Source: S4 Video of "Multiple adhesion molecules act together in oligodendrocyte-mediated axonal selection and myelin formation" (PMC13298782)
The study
The authors delete myelin-associated adhesion molecules (Cadm4, Mag and Cntn1b), in different combinations, in zebrafish and ask what they do in the interaction of oligodendrocytes with axons in the spinal cord.

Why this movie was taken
It is one of a set of time-lapses of single oligodendrocyte-lineage cells, one per genotype, filmed in living, anaesthetised larvae at about 2.5-3.5 days post fertilization. This one is a cadm4-/- mag-/- double knockout (label at top right). Cells are sparsely labelled with myrf:EGFP-CAAX, a membrane-targeted EGFP in newly differentiating and early myelinating oligodendrocytes; axons are not labelled. The image is shown in inverted grey, so dark means more EGFP. Single panel, confocal z-stacks (0.5 µm steps) shown as a projection, one every 15 min for 13 h; the clock at top left is in hours. The yellow arrowheads were added by the authors to mark sites of interest. Scale bar 10 µm.

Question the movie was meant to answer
How do the processes and any myelin sheaths of a single oligodendrocyte without Cadm4 and Mag behave over time?

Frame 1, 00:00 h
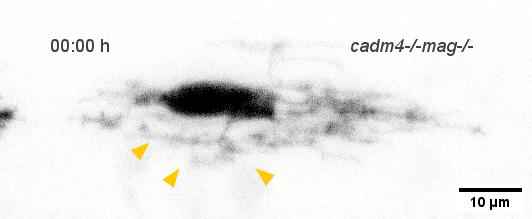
This is a single oligodendrocyte in the spinal cord of a living larva, and it appears to be at the exploratory stage, before stable myelination. Its EGFP-CAAX marks the plasma membrane, and myrf promoter activity indicates that it has begun to differentiate. Normally such a cell extends many fine processes that sample nearby axons. Some contacts are retracted, while others spread along the axon and wrap it, becoming sheaths that elongate over hours.

Adhesion molecules help membrane recognise and hold the axon: in other work, glial Cadm4 binds axonal Cadm partners and Mag binds axonal gangliosides. With both missing, the movie asks whether contacts still form, whether they mature into sheaths, and whether those sheaths stay in place and keep a normal shape.

At the start, the cell already has an elongated soma and a rich arbor. Most branches run lengthwise on both sides, probably following unlabelled axons, so contact and alignment do not seem to be abolished. A thin stalk leaves the soma and joins faint, patchy longitudinal membrane near the marked sites, possibly nascent sheaths. I see no convincing smooth tube with two clear edges, so wrapping is unproven. One frame cannot distinguish immaturity from a mutant defect.

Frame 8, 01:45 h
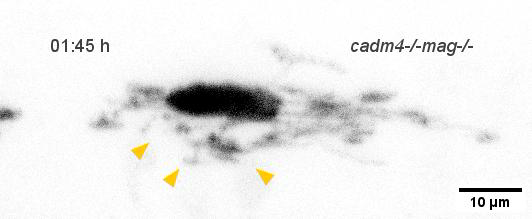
The oligodendrocyte is still exploring, remodelling its contacts faster than it consolidates them. The faint lengthwise membrane below the soma, near the leftmost marked site, breaks into patches within about 30 min. This weakens my earlier suggestion that it was a nascent sheath. Over the next hour, patches in this region shift and merge, and by 01:30-01:45 a compact, denser patch lies close to the stalk from the soma. Membrane is probably being withdrawn from some contacts and gathered at others, whether as a contact starting to wrap or as membrane that has failed to spread along its axon.

Turnover is selective. On the opposite side of the soma, the T-shaped branch loses one arm but keeps the other, while the longest process edges outward by 1-2 µm and its tip thickens. Some processes therefore last well over an hour without Cadm4 and Mag. No smooth, elongating sheath is evident, and such turnover is also the rule in normal zebrafish oligodendrocytes, which lose about 80-90% of the ensheathments they start [PMC10198724], so it is not yet evidence of a defect.

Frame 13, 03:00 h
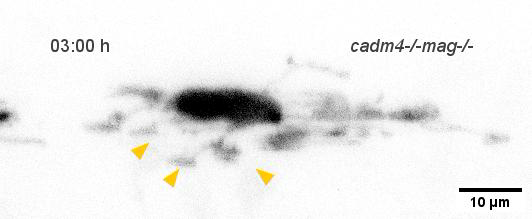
The oligodendrocyte is redistributing membrane from a fine, tangled arbor into fewer, denser contacts. Between the soma and its longest process, several thin branches fade or withdraw, including a faint lower one lost by 02:00. From about 02:15, membrane builds up in a compact patch beside that end of the soma and in a thicker lengthwise segment along the longest process, whose tip creeps another 1-2 µm outward on its thin thread. The cell is probably stabilising some axon contacts and supplying them with membrane while pruning others, although overlapping processes in the projection could also look like thickening.

At the marked sites, the patch near the stalk persists but changes shape without clearly lengthening. Small patches beside the two leftmost arrowheads also persist, with the middle one waxing and waning. Without Cadm4 and Mag, contacts can thus be held for more than an hour, but holding on has not yet become sustained extension along an axon. Wrapping remains unproven, and a slow-maturing normal cell could look similar.

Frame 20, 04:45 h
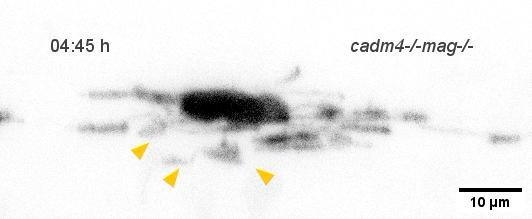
The oligodendrocyte is moving from exploration towards spreading along a few tracks. On the side toward the leftmost marked site, an irregular contact straightens into a lengthwise segment about 8 µm long, and from about 04:00 the process above it extends by roughly 5 µm. On the opposite side, the compact patch beside the soma lengthens from about 7 to 10 µm and resolves into near-parallel strands. Farther out, a thin lengthwise strand about 7 µm long appears beside the longest process from about 04:00, and the distal tip spreads from under 3 to over 4 µm. Each is probably membrane spreading along its own axon, since the strands differ in density and in where they end, although the projection cannot show wrapping. Spreading along axons is thus probably possible without Cadm4 and Mag.

Pruning continues: the T-shaped branch loses its remaining arm between about 04:00 and 04:30, leaving a stub. The thick segment on the longest process also shrinks, from about 7 to 3 µm, so my suggestion that it was being stabilised was premature.

At the marked sites, the stalk-linked patch flattens into a triangle with a slightly broader base, perhaps starting to spread, while the two smaller patches remain faint and variable.

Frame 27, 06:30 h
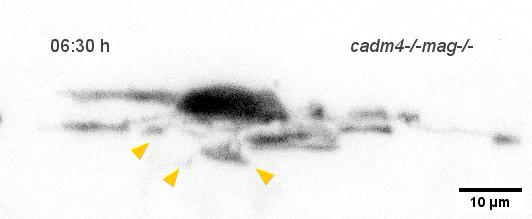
The oligodendrocyte is consolidating: a few contacts lengthen while weaker ones are withdrawn. On the side toward the leftmost marked site, both lengthwise processes extend a further 2.5-4 µm away from the soma, and the upper one fills in to a more even thickness. On the opposite side, the near-parallel strands lengthen together from about 10 to 14 µm, growing at both ends. The upper is dense and shorter, the lower thin and longer, with diffuse membrane bridging them at the far end, so they are probably two neighbouring contacts rather than the two edges of one sheath. Sustained spreading thus does not strictly require Cadm4 and Mag.

The oblique stub left by the T-shaped branch persists until 06:00, then merges into a shoulder on the soma by 06:15, so its membrane is probably reabsorbed.

The marked contacts fare differently. The middle patch shrinks to a trace by 06:00. The leftmost thickens to about 4 µm by 05:45, then fades back, and the stalk-linked triangle gains only about 1 µm at its base. These sites may be failing to convert contact into wrapping, but loss of some early contacts is also normal.

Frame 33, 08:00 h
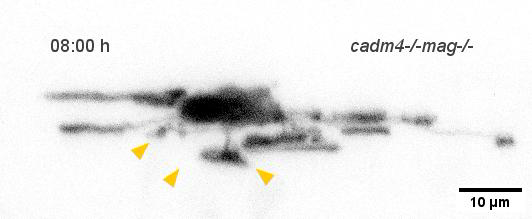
The oligodendrocyte is now feeding membrane into contacts it already holds, but lengthens only some of them. EGFP-CAAX strengthens across most processes while the soma does not brighten, as expected if membrane is being delivered outward, although rising reporter expression could contribute. The upper process toward the leftmost marked site extends about another 4 µm, while its lower neighbour barely advances. On the opposite side, a short segment along the longest process gains about 2 µm, and beside it two parallel strands about 2.4 µm apart become similarly dense over 6-8 µm, probably two nascent sheaths on neighbouring axons. The distal tip holds, though it is more compact.

Nearer the soma, the lower strand clearly outreaches the upper by 07:30, then partly withdraws. This independent behaviour supports neighbouring processes rather than one sheath.

At the marked sites, the middle trace is lost by 07:15. The leftmost patch persists, then shrinks from about 4 µm at 07:30 to a compact spot by 08:00. The triangle roughly doubles in density and its stalk is clearer, yet its base stays about 7 µm long. Membrane is probably accumulating there without spreading along an axon, which fits impaired sheath extension but could also be a normal pause.

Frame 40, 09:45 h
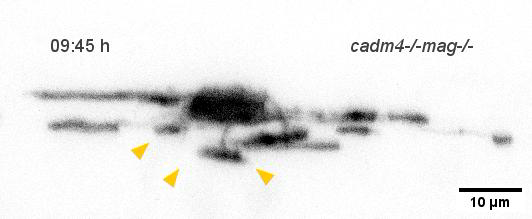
The oligodendrocyte keeps its main contacts but redistributes membrane unevenly among them, with growth on some tracks and shortening on others. The upper process toward the leftmost marked site extends about another 2 µm. Its lower neighbour shifts outward by 1.5-2 µm at both ends, so it moves along its track with almost no net lengthening.

The leftmost contact dwindles to a small fragment by 08:45. By 09:00 an oblique process links it to the soma, and by 09:45 it has filled into a lengthwise segment about 5 µm long. The cell has thus rebuilt a weak contact without Cadm4 and Mag; normal oligodendrocytes also ensheath the same stretch of axon repeatedly before a sheath holds or is lost [PMC10198724]. The triangle flattens into a bar on its thin stalk, still about 7 µm long, so spreading remains stalled there; the middle site stays empty.

On the opposite side, the lower of the two paired strands shortens from about 7.5 to 5.5 µm, mostly from its far end, while the upper becomes much denser in a shorter core. The segment beyond them along the longest process lengthens from about 5 to 6.5 µm. The two strands therefore probably follow separate axons, and the lower is a young contact giving up length. The soma draws in from its opposite end, leaving a thin membrane arch, possibly as it feeds or resorbs processes there.

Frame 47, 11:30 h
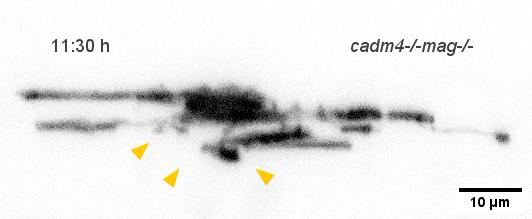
The oligodendrocyte is sorting its contacts further: established tracks keep lengthening while the marked contacts collapse. The contact rebuilt at the leftmost marked site lasts only about an hour. Its link to the soma is clearest at 10:00, then the segment shrinks to a spot by 10:30 and to faint fragments by 11:00. The cell can therefore re-form this contact without Cadm4 and Mag, but does not hold it.

The stalk-linked bar condenses between 10:15 and 11:00 into a dense knob about 3.5 µm long with a thin tail. Its membrane is probably drawn together rather than spread along an axon, as if stalled wrapping were giving way to retraction. Meanwhile the dense strand beside it extends its near end by about 2 µm and reaches the stalk by 11:30, so membrane may be diverted to that neighbour.

Elsewhere, both processes toward the leftmost marked site extend about 2 µm; the lower now truly lengthens because its inner end stays put. On the opposite side, the lower strand near the soma gains about 2 µm, and the paired strands farther out stop shortening. The defect, if there is one, is therefore not a general block to extension; normal cells also lose some contacts.

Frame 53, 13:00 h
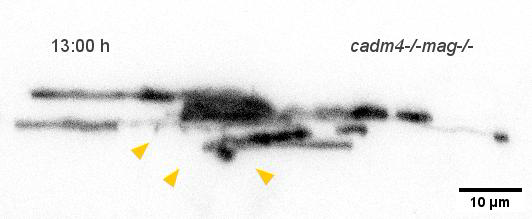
The oligodendrocyte ends the movie still adjusting its established contacts in opposite directions, while none of the marked contacts has become an elongating sheath. Toward the leftmost marked site, the lower process extends outward by about 3.5 µm with its inner end nearly fixed, but the upper one gives back nearly 2 µm, so its long advance is not secure. On the opposite side, the long strand near the soma holds its length and the distal tip stays anchored.

At 12:00 the soma end briefly rounds into a lobe and fine beaded processes reach toward the leftmost and middle sites. By 12:15 these are mostly gone, but very faint threads now run outward between the two long processes and past their ends; they too are gone by 12:30. This is probably a short bout of renewed probing that finds no lasting hold, although a neighbouring cell could supply the outermost threads. The stalk-linked knob shrinks by about a quarter but stays dense and attached.

Without Cadm4 and Mag, this cell can thus contact and extend along probable axons, but converts some contacts poorly into stable, elongating membrane. In the companion wild-type cell a small stalked contact is also lost, re-formed, drawn into a spot and finally withdrawn, so this kind of failure is not peculiar to the mutant. Only counts over many cells could show whether it is more frequent here.

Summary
A differentiating oligodendrocyte samples axons with many processes, withdraws most, and converts some contacts into sheaths that elongate along the axon. In normal zebrafish about 80-90% of ensheathments are lost, often after repeated attempts on the same stretch of axon [PMC10198724]. Glial adhesion molecules probably help decide which contacts hold.

This cell, without Cadm4 and Mag, begins with a tangled arbor (00:00), prunes it and gathers membrane into fewer, denser patches by 03:00. From about 04:00 to 06:30 it spreads along a few lengthwise tracks, probably axons. Membrane label in the processes then roughly doubles by the end, while the soma does not brighten. By 09:45 the upper process toward the leftmost marked site is more than 20 µm long. It later gives back nearly 2 µm, while its lower neighbour reaches about 16 µm by 13:00. On the opposite side, two strands near the soma lengthen. Farther out, one strand shortens while its neighbours gain membrane, and a thinly tethered distal tip persists.

The marked contacts do worse: the middle one is lost by 07:15, the leftmost is rebuilt by 09:45 and then lost by about 11:00, and the stalk-linked one stays near 7 µm before condensing into a knob.

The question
The movie answers the question partly. It clearly shows that this oligodendrocyte can form, align and extend processes without Cadm4 and Mag (06:30, 09:45, 13:00), so neither is strictly required for these steps. It also shows unstable or stalled contacts at the marked sites: one disappears (03:00 versus 09:45), one is rebuilt and lost (09:45 versus 13:00), and one collapses into a knob (09:45 versus 13:00).

The longer, even segments joined to the soma by thin threads look like the sheaths of the companion wild-type cells with the same label, so they are probably sheaths. Wrapping itself is not shown, because axons are unlabelled and the projection does not resolve it.

The companion wild-type cell also loses, rebuilds and finally withdraws a small marked contact, and control oligodendrocytes in another zebrafish study retract about three sheaths from axons during time-lapse [PMC6912162]. The failures here are therefore normal in kind. Whether they are more frequent without Cadm4 and Mag needs counts over many cells.

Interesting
1. Neighbouring processes behave oppositely: after 11:30 the upper one retracts while the lower one extends. Single normal oligodendrocytes also grow some sheaths while retracting others [PMC6912162], so this local control seems to survive without Cadm4 and Mag. The observation is fairly certain; the cause, perhaps each axon's identity or activity, is not. Label axons and image calcium in processes and axons together.

2. The stalled bar condenses into a knob within about 45 min (10:15-11:00) while the dense strand beside it extends to the same stalk by 11:30. The bar may have lost adhesion along its length while keeping one anchor, and its membrane may pass to the neighbour. The wild-type contact also shrinks to a spot but then vanishes within about an hour, whereas this knob is still attached two hours later; one cell of each cannot show that this difference is real. Confidence is moderate for the collapse and low for its cause. Time the interval from collapse to withdrawal in wild type and single mutants, with an axon label, and photoconvert membrane in a condensing bar to see where it goes.

3. The distal tip, on a thin thread, spreads from under 3 µm to over 4 µm by 04:45, then shrinks back to under 3 µm by 13:00 without letting go. Anchoring and spreading may therefore be separable, with other adhesion molecules, possibly Cntn1b, holding the tip. This is speculative. Compare tip lifetimes with triple mutants also lacking Cntn1b, and restore Cadm4 or Mag in single cells.

